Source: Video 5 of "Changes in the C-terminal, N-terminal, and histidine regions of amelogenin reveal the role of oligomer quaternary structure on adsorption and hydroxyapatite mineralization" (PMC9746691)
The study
The authors delete chosen residues from recombinant amelogenin made in E. coli (full-length form: rpM179) and use in situ atomic force microscopy (AFM) and mineralization assays to test what those residues do in the protein's interaction with hydroxyapatite (HAP), the mineral of enamel.

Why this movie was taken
It is one of a series filming each protein under the same conditions. Here the protein is H8, which lacks eight histidines of the central region, at 15.6 µg/ml in 25 mM Tris-HCl, pH 8.0, at ambient temperature, over the (100) face of a single HAP crystal. There are no cells and no fluorescent markers. It is a single panel of AFM images in a brown-to-yellow false colour; brighter presumably means higher, but no colour scale is given. Time zero is when protein solution is injected into the liquid cell. The printed clock runs from 0 to 88.07 min over 35 frames. Scale bar 200 nm.

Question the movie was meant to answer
Does the crystal surface change over time in the presence of H8, and if so, how fast, how much of it, and with what size and arrangement of features?

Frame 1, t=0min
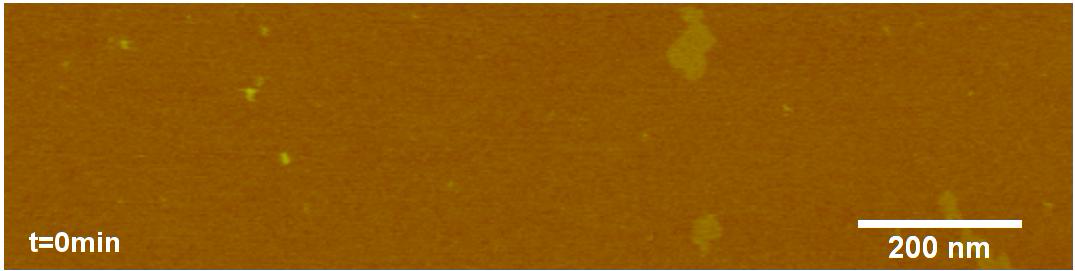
Amelogenin, the main protein of forming enamel, is about to meet the mineral it helps organise. It has a tyrosine-rich N-terminus, a long central region rich in proline, glutamine and histidine, and a short charged C-terminus. Other work shows that it self-assembles into oligomers and nanospheres, and that it binds apatite largely through charged residues, the C-terminus in particular. H8 keeps those ends but lacks eight central histidines. At pH 8 histidines are mostly uncharged, so losing them may alter folding, hydrogen bonding or protein–protein contacts more than net charge. The experiment asks whether H8 can still adsorb on the HAP (100) face and assemble there.

At injection the crystal is almost bare: most of the face is one smooth terrace, with no periodic pattern or film. A few flat, irregular islands, the largest about 55 by 85 nm, rise slightly and fairly evenly above it. They could be remnants of a mineral layer or patches of very early adsorbed protein; their flat tops and presence at time zero make mineral plausible, but height alone cannot decide. The scattered, brighter specks, roughly 10–15 nm across and probably broadened by the tip, could be the first protein oligomers or contaminants. This sparse surface is the baseline for judging any later coverage.

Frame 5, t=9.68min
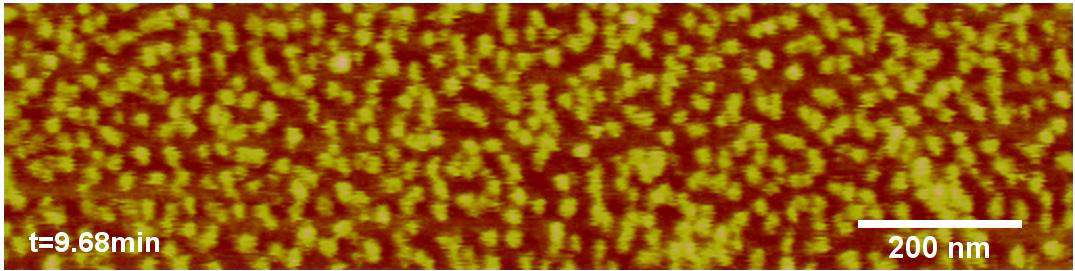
H8 has adsorbed across the whole (100) face, so the eight missing histidines are not essential for binding. The terrace carried only scattered, streaky specks at 1.78 min, as if the first proteins were loosely held or still mobile. By 4.20 min separate particles dotted it everywhere, about 760 per square micrometre. They then grew more crowded, to about 1,030, and now cover nearly half the surface. Between 6.63 and 9.68 min they also became broader and about half as tall again within one scan. Protein joining them could do this, but so could gentler tip contact or a changed height scale. The deepening background partly reflects image levelling, not crystal dissolution.

Most particles are about 17–18 nm wide at half height, including tip broadening, so they are probably oligomers. They could arrive preassembled or grow as more protein joins adsorbed nuclei; the images cannot separate these routes. Some touch in short chains, but there is no common alignment or regular spacing. That suggests many independent attachment sites, with charged residues, including the retained C-terminus, the likely anchors.

The original islands persist under particles that decorate them, which strengthens the case that they are mineral.

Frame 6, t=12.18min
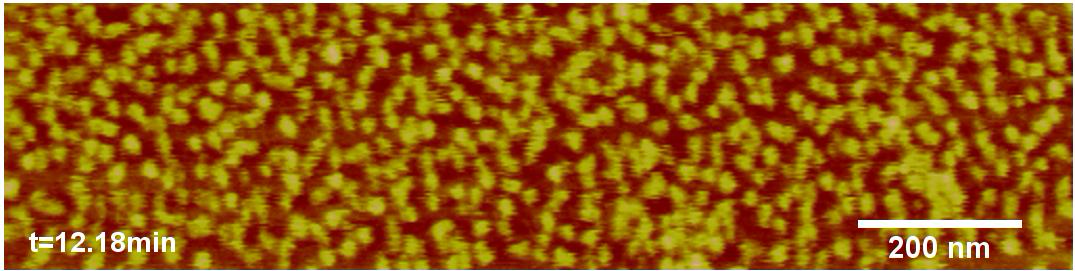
The adsorbed H8 particles now behave as anchored units, and the layer is filling in only slowly. Many can be recognised 2.5 minutes later: a ring of particles around a bare patch, the touching pair beneath it and several isolated neighbours keep nearly the same relative positions. They shift together by roughly 10–15 nm, as scan drift would produce, rather than by independent diffusion. Retention without the eight histidines suggests that other contacts, probably charged ones, hold the protein on HAP.

Crowding increases by about 5%, and some gaps narrow or are bridged, notably around the ring, but dark spaces remain everywhere. Uptake may be slowing as fewer sites stay accessible, although this small change cannot establish a rate. One particle at the top of the ring looks fainter, which could mean protein loss, rearrangement or uneven tip tracking. Particle width is still about 17–18 nm at half height, with no common orientation or regular spacing, so H8 has bound but not visibly ordered.

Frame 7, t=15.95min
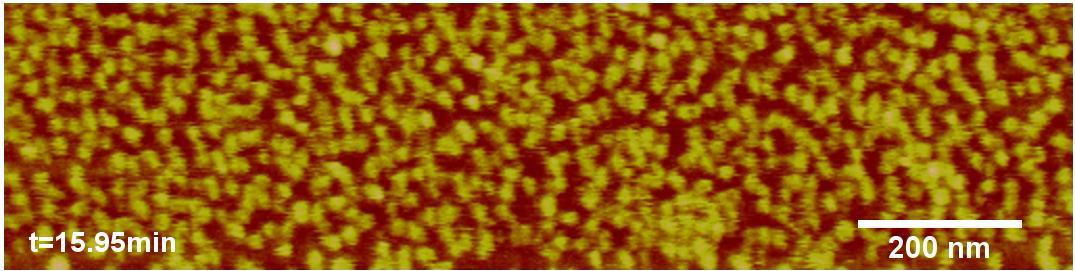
The H8 layer stays anchored while its remaining gaps fill unevenly. Left of centre, most particles keep the same neighbours after about 3.8 minutes. A close pair, a larger two-particle cluster and several singles all shift together by about 10–15 nm, again as drift would produce. Between them, a distinct particle now occupies a gap that held only a faint streak, and two neighbours have joined into one elongated body. Another elongated particle now looks more like two, so contacts may be rearranging as well as accumulating, although tip noise could blur such boundaries.

Across the face the particles are about 10% more numerous than at 12.18 min, especially over the decorated island near the centre. Bare crystal that had formed long connected channels is now largely cut into separate pockets. New H8 is probably settling between established particles, where neighbours restrict access. Width at half height remains near 17–18 nm, suggesting that coverage rises mainly by adding similar-sized units rather than enlarging existing ones. Short chains still point in different directions, so crowding has not yet produced visible order.

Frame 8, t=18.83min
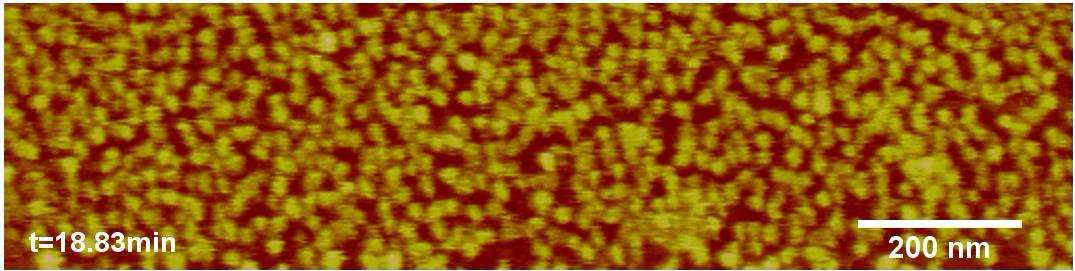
H8 is still slowly closing gaps while it rearranges locally within a mostly anchored layer. Near the centre of the face, several particles and the largest bare gap keep their relative positions after a common shift of about 5–10 nm, so most contacts with the crystal hold. Across the whole face the share that looks bare falls from roughly 31% to 26% over 2.9 minutes, while particle number hardly changes, so much of the gain probably bridges or broadens existing groups.

Above that gap, one particle is no longer distinct and the bare area extends into its place, while a broad body now spans a nearby space. The protein may have detached or shifted about 15–20 nm to join its neighbours; at this interval, loss with separate adsorption looks the same. Below the gap, formerly separate particles are linked by a lower, blurred bridge, either new protein or looser contact seen through tip noise.

Gaps are therefore not simply filling one by one: some H8 contacts probably remain reversible. Particles are still about 17 nm wide at half height, without shared alignment.

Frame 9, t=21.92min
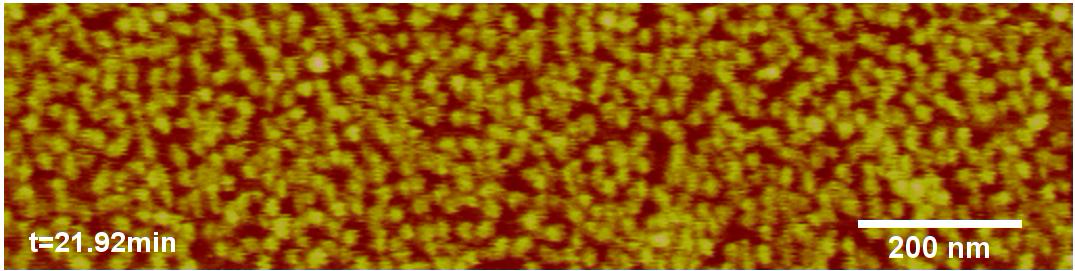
The H8 layer remains anchored and is still changing only locally, with little clear net gain in coverage over 3.1 minutes. Around the decorated island in the right half, several single particles and a vertical pair keep their neighbours after a common shift of about 25–30 nm. This movement is therefore scan drift, not migrating protein.

Left of the island, a faint column has become a distinct, roughly 20 nm particle. Just above it, another distinct particle now borders or partly fills a former gap. H8 may have settled there, or existing protein may have moved or become held more firmly, which would let the tip trace it more clearly. On the island, a broad, blurred cap now appears as several particles, probably because contacts shifted or the tip resolved them better.

Particles on the island are similar in width to those on the terrace, so both probably carry similar oligomers. Bare gaps persist, and no shared alignment has appeared.

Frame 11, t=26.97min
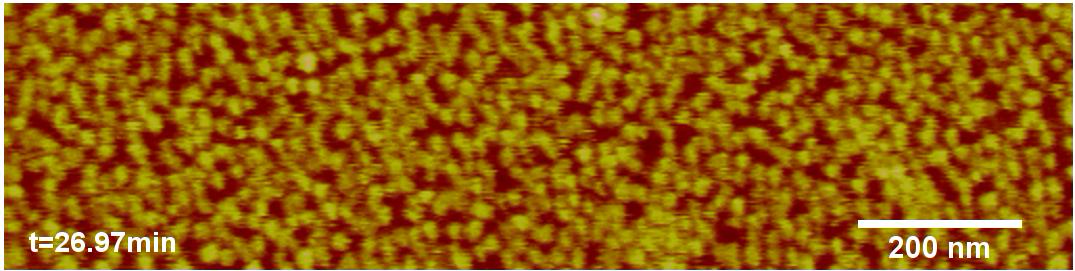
H8 is still exchanging or shifting locally within an anchored layer, with gains in one place and losses in another. In the lower left of the face, two single particles and a bare patch beside them keep their spacing after a common drift of about 13 nm. Just below that pair, a gap about 20 nm wide roughly doubles in width over two successive scans. A blurred patch above them also opens into a bare centre. The stepwise widening makes a single noisy scan an unlikely cause; protein probably left, or drew together with its neighbours.

The opposite happens left of the largest gap near the centre of the face: a ring-like group loses its bare middle and becomes a continuous patch, while the large gap persists.

More low, blurred material now joins particles elsewhere, perhaps newly arrived or loosely held H8, although tip noise could contribute. Gains slightly outweigh losses: apparently bare crystal falls from about 26% to 22% of the face over these two scans. Particles now stand out slightly more narrowly, about 16 nm at half height, perhaps because their bases are merging; their arrangement stays random.

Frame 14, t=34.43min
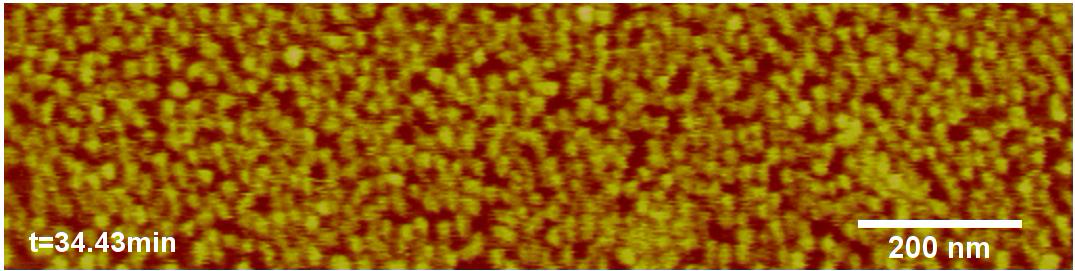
H8 is still remodelling within an anchored layer, and single sites can now be seen filling or emptying over several minutes. Toward the right end of the face, a rounded bare gap, the particle beside it and several neighbours stay together after a common drift of about 10–15 nm. Just beyond the next small gap, a low spot turns into streaky material and then, over successive scans, a distinct particle. Protein probably visits this site loosely before it is held firmly, or a small oligomer grows as more H8 joins.

Nearby, a close pair shows the reverse: its outer member shrinks and fades step by step while its partner stays tall. Gradual loss suggests some oligomers shed protein or flatten rather than leave whole, though softer tip contact could contribute.

Across the face, particles are several per cent more numerous than at 26.97 min and gaps are slightly narrower, so slow filling continues beneath these exchanges. Neighbours now sit about 20 nm apart centre to centre and are about 15 nm wide at half height, without shared alignment.

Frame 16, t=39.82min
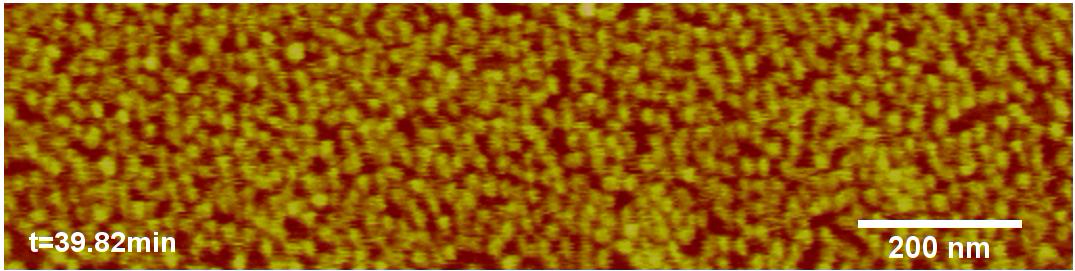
H8 is still remodelling an anchored layer, and touching particles now begin to look more elongated than round. Beside the large gap near the centre of the face, an elongated body keeps its place, while the curved group next to it becomes an upright column by 36.88 min and remains one. The two lie side by side, about 25–30 nm apart with a low groove between them. Neighbouring oligomers have probably tightened contacts or recruited protein along one direction; short, slightly tilted rows elsewhere could be similar, though too patchy to call order.

Toward the right end, the rounded gap opens into a slot roughly 70–80 nm long by 36.88 min and stays open. Several units there must have left or drawn into their neighbours, so even established contacts can be released. The central gap narrows instead, and many gaps on the left look smaller. Losses and gains therefore roughly balance, with a small net gain possible.

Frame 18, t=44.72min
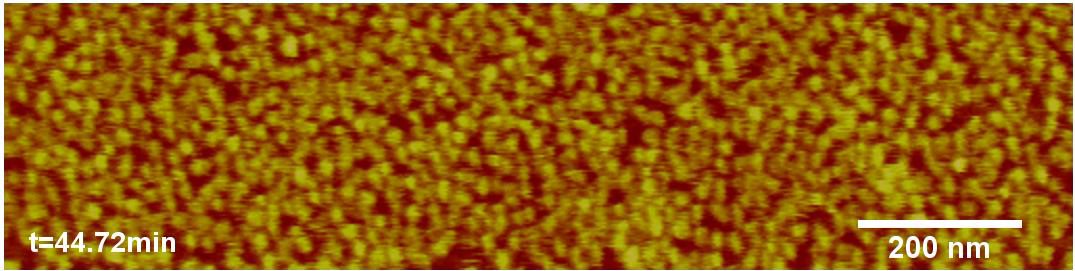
H8 is still loosening and re-forming contacts within an anchored layer, and the hint of local alignment has not lasted. Near the centre of the face, two persistent gaps and several particles keep their spacing after a common drift of about 8 nm. Beside the larger gap, the columns and neighbouring particles merge by 42.32 min into an irregular patch about 40 nm across, which remains. Their elongated shape was therefore probably one transient arrangement of oligomers, not the start of ordered assembly.

Below this patch, the left member of a close pair fades over two successive scans, and the broad particle to its left ends up smaller and fainter. Protein probably left or flattened there, though softer tip tracking could contribute. The large gap has reopened to roughly 25 by 40 nm, reversing its earlier narrowing, while the slot toward the right end looks shorter and partly filled. Gaps thus open and close without clear net gain, consistent with near-balanced exchange or local rearrangement.

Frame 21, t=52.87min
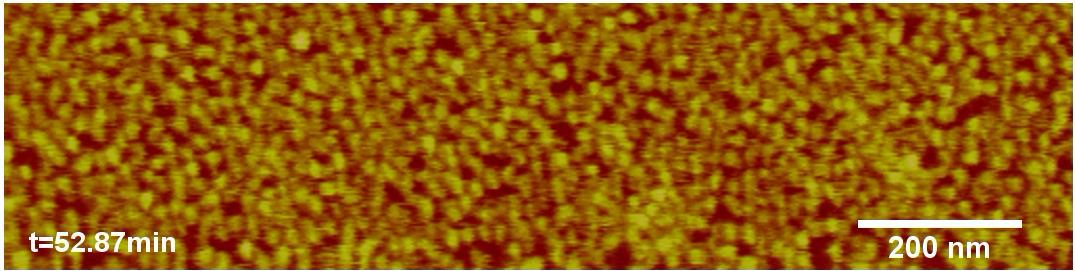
H8 now partly closes gaps near the centre of the face that had stayed open, though the anchored layer still gives ground elsewhere. Several dark spaces and a particle below the large gap keep their spacing after a common drift of about 20 nm, so the fates of individual sites can be compared. The large gap persists through 49.40 min. By 52.87 min low, blurred material crosses its middle and leaves two smaller openings, while the rounded gap below it shrinks to a slit. Newly bound H8 or spreading neighbours could bridge them, but the blurring means that unsteady tip tracking may exaggerate the closure.

Toward the right end, the slot remains bare and lengthens again to roughly 65–70 nm, reversing its earlier partial filling. Local closure thus does not establish a large net gain across the face. Particles still touch in irregular groups without shared alignment, so H8 has probably reached dense coverage through local remodelling without visible ordered assembly.

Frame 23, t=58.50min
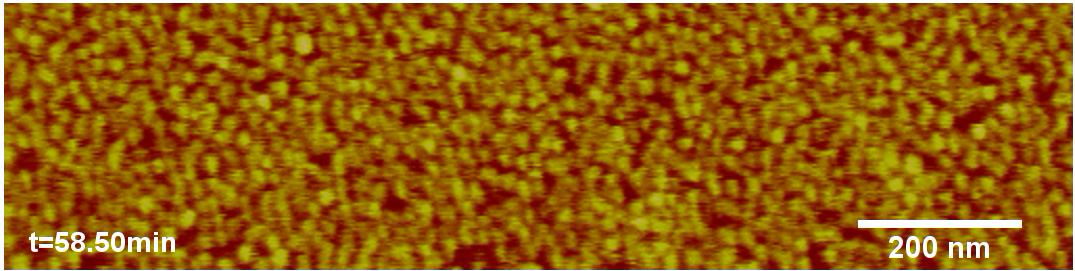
H8 reopens gaps that it had just bridged, so the dense layer is still remodelling rather than steadily filling. Near the centre of the face, the bridge across the large gap is broken by 55.23 min, and bare crystal shows again as a narrow slit through 58.50 min. The rounded gap below it recovers nearly its full width over the same two scans. Much of the closure at 52.87 min was therefore loosely held protein or unsteady tip tracking; only part of the large gap's width stays filled.

Toward the right end, the slot shortens from about 70 to roughly 45 nm, and by 58.50 min a distinct particle stands at its edge. H8 probably settled there, or neighbours moved inward.

Left of centre, a bright particle and a triangular gap keep their spacing after a common drift of about 10 nm. The gap widens from about 20 to 30 nm as a particle below it breaks up and flattens, suggesting local loss or relaxed contacts. Nearby, two particles nearly join into a column about 60 nm long. Similar columns were transient before, so this is not yet evidence of ordered assembly.

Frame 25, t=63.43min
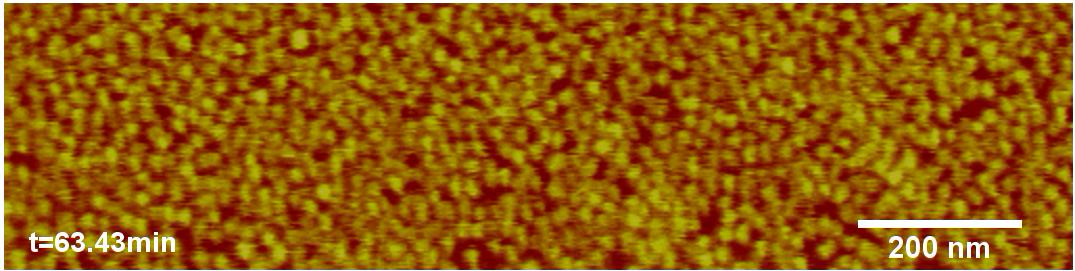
H8 is still exchanging or rearranging locally, and both a column and a new contact prove short-lived within the anchored layer. Toward the left end, a slanted body about 35–40 nm long shortens by 61.02 min to one rounded particle of about 20 nm, which remains at 63.43 min. Neighbouring particles and a gap roughly keep their spacing, so this is a real local change. The upper part probably detached, flattened or joined a neighbour, again suggesting that columns are loose contacts between oligomers.

Toward the right end, the distinct particle beside the slot no longer stands out by 61.02 min and has not returned at 63.43 min, so binding there was brief. The slot stays about 45–50 nm long. By contrast, the tall particle left of centre has held the same site since 1.78 min, before the layer formed around it. It stands well above its neighbours, so it may be a larger aggregate, or a deposit that is not H8 at all, rather than proof that ordinary sites differ in strength. Coverage shows no clear net gain over these scans, and no shared alignment has appeared.

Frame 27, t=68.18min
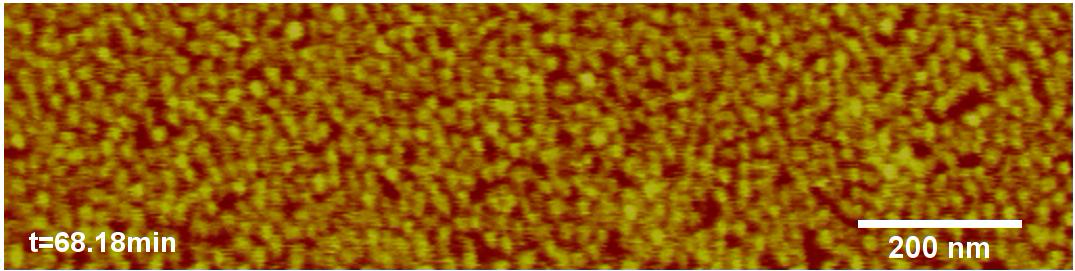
H8 is still leaving or regrouping at individual sites while the layer as a whole stays anchored. In the lower right-centre of the face, a bright particle and the gap above it keep their spacing after a common drift of about 5–10 nm. Between them and the large gap to the right, a low spot opens over two successive scans into a gap about 20–25 nm wide. Beside it, an elongated particle stays distinct at 65.75 min but is thinner and fainter by 68.18 min, when a new rounded body stands next to it. The protein may have regrouped over this short distance, although loss and separate adsorption would look the same.

The large gap itself narrows and then widens again, so that brief closure was reversible or partly tip noise. Toward the right end, the slot stays open, and the tall particle left of centre still holds its place. There is no clear net gain in coverage and no shared alignment, consistent with a layer near a balanced, disordered state.

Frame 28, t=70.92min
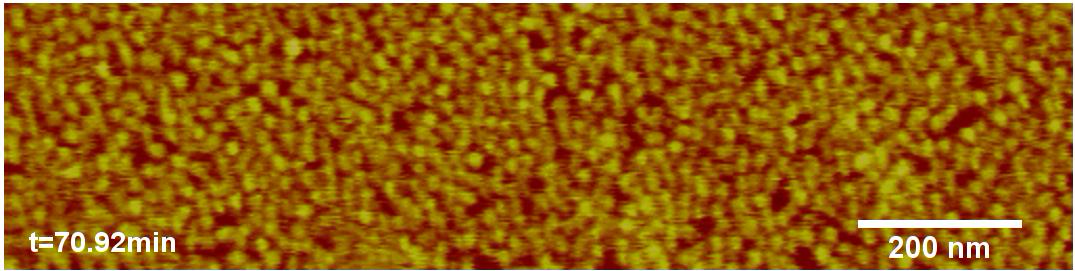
H8 is still redistributing over tens of nanometres while most of the layer stays anchored. Toward the right end of the face, the tall particle beneath the slot, the rounded gap below it and several neighbours keep their spacing after a common drift of about 20 nm, and the tall particle left of centre also persists.

Left of the slot, a broad particle about 25 nm wide stands where there was only low material, while a smaller particle next to that site is no longer distinct. H8 may have regrouped, or one oligomer left as another bound. Below the slot, a faint spot becomes a clear, rounded particle, probably through added or more firmly held protein.

Losses accompany these gains: the rounded gap stretches from about 20 to 35 nm as material beside it thins, and the slot joins a neighbouring pocket. Local turnover thus continues without clear net gain or shared alignment, although a single scan cannot show whether these changes last.

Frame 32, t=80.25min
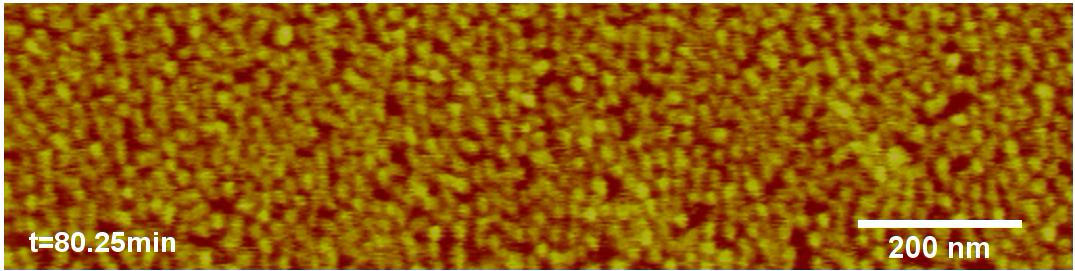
H8 is still exchanging or regrouping locally, but some openings in its layer now outlast many rearrangements around them. In the lower right-centre of the face, the larger gap changes outline from scan to scan as streaky material crowds its rim, yet it stays roughly 25–35 nm across and does not fill. The gap to its lower left remains open after a common drift of about 15–20 nm, as does the slot toward the right end after narrowing briefly. Protein at such rims is probably held loosely, and these pockets may lack the space or contacts that an incoming oligomer needs.

Just above, a small gap lengthens to about 35 nm by 75.83 min. Two particles stand clearly beside it at 77.97 min, then blur into lower material as the gap contracts at 80.25 min. These contacts appear brief, although softer tip tracking could exaggerate the fading. The tall particle left of centre persists throughout. Particle number and apparently bare area hardly change over these 9 minutes, and no lasting alignment appears, consistent with a near-steady, disordered layer.

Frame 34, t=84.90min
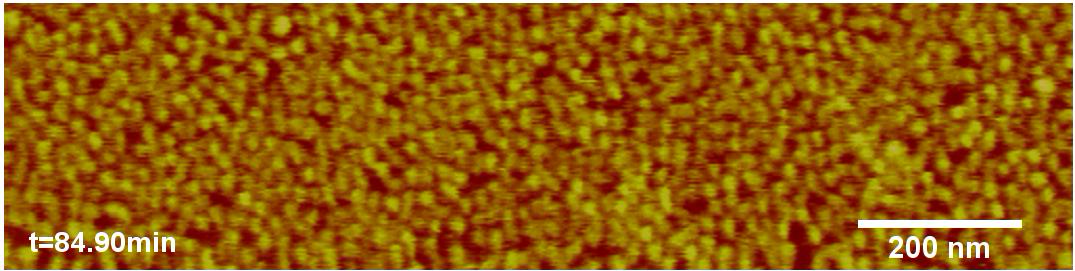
H8 is still regrouping at single sites, and a long-lived opening now partly closes. Toward the right end of the face, the tall particle beneath the slot, the gap below it and several neighbours keep their spacing after a common drift of about 7–10 nm. The slot loses its narrow lower tail over the two scans and ends as a rounded gap roughly 25–30 nm across, crossed there by low material that is probably spreading or loosely held protein.

To the slot's right, faint material firms up into a distinct particle by 82.58 min and stays. Between slot and lower gap, low material beside an existing particle becomes an elongated pair, then two separate bodies. Both suggest oligomers growing or becoming better anchored in place. Left of the slot, a broad particle shrinks and fades, so local loss or flattening continues too.

The tall particle left of centre persists. Particle size and disorder are unchanged, and these local gains do not establish rising coverage.

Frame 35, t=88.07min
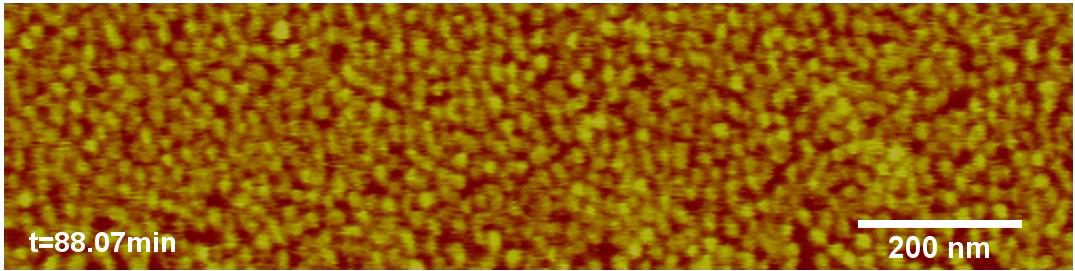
H8 ends the movie still remodelling locally within an anchored layer, and the slot's partial closure did not last. Toward the right end, a pair of particles and several gaps keep their spacing after a common drift of about 5–7 nm. The slot regains its lower-left tail and is about 45 nm long, so its earlier filling was probably loosely held protein. The particle beneath it flattens into low, streaky material while material on its right sharpens into a particle. H8 may have regrouped, or one oligomer left as another was held more firmly. The two bodies that had separated below the slot rejoin, so that contact is reversible too. The tall particle left of centre remains as prominent as at 84.90 min.

Over 88 minutes, H8 covered nearly half the (100) face within 10 minutes. Particle number then rose about 40%, mostly by 40 min, and levelled off near 1,450–1,500 per square micrometre after about an hour. Little of the 9.68 min arrangement can still be recognised, so local changes add up to extensive rearrangement although neighbours hold from scan to scan. Particles about 15 nm wide at half height and 20 nm apart never showed lasting alignment, so without these histidines H8 still binds but does not visibly order here.

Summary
H8 is an amelogenin that binds apatite without eight of its central histidines and forms a particulate layer on the HAP (100) face. At 0 min the terrace was nearly bare, with a few low islands, probably mineral. Sparse, streaky specks at 1.78 min became separate particles across the face by 4.20 min, and these covered nearly half of it by 9.68 min. They were then about 17–18 nm wide at half height, including tip broadening, so probably oligomers. Amelogenin nanospheres are reported to break into oligomers and monomers on charged mica (PMC4109566), which could happen here too.

Neighbouring particles drifted together, showing that they were anchored from scan to scan, while single sites filled, emptied, joined or split. Beneath this, filling continued slowly: particle density rose from about 1,030 per square micrometre at 9.68 min to 1,230 at 18.83 and 1,430 at 39.82 min, then levelled off near 1,450–1,500 after about an hour. Local changes also accumulated: little of the 9.68 min arrangement could be recognised at 88.07 min. Charged residues, including the retained C-terminus, are the likely anchors, but the movie does not test this.

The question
Yes, the surface changes, and the movie answers this clearly for timing and approximate extent, partly for size and arrangement. The nearly bare face carries particles everywhere by 4.20 min and is nearly half covered by 9.68 min. Between 12 and 16 min bare channels break into pockets. Apparently bare area falls from about 39% at 9.68 min to 22% at 26.97 and 16% from 68.18 min onward, leaving a dense but incomplete layer. These percentages are estimates, because there is no height scale. Late particles are about 15 nm wide at half height and 20 nm apart. They form short, variously directed chains; only a weak directional bias, near the detection limit and possibly from tip or scan, is present, with no regular lattice. In the companion movie of full-length rpM179 at the same concentration, particles cover only about 7% at 12 min and 25–30% at 90 min. Losing these histidines therefore goes with faster, denser adsorption, although each protein is represented by one area.

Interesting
1. Filling has two phases, rapid to about 10 min and then slow. Crowding may block incoming oligomers, or they may settle only when neighbours rearrange. H8 at 31 and 125 µg/ml packs the face within about 5 min, so supply also limits the early rate. At 125 µg/ml larger, taller bodies stand on the packed layer by 121 min, but nothing like that appears here. I am confident of the slowing, less so of the cause. A buffer rinse would separate blocking from reversible exchange.

2. Anchoring and turnover coexist. Most of the difference between one scan and the next does not accumulate, so tip noise or quick reversible motion explains many single-scan changes; a smaller lasting part replaces most of the pattern over tens of minutes. Some openings survive: the slot toward the right end repeatedly narrows and reopens from 36.88 to 88.07 min, and a rounded gap near the centre reopens within one or two scans of closing. The tall particle left of centre, there since 1.78 min, may be a larger aggregate. Binding strength may vary with local mineral chemistry or oligomer contacts; I am moderately sure only of the persistence. Faster, lower-force AFM and repeat adsorption on the same area would test this.

3. Columns form and dissolve, as at 36.88–42.32 and 58.50–61.02 min. Oligomers may contact one another too weakly to propagate order. I have low confidence; varying scan direction and testing single-histidine mutants would help.

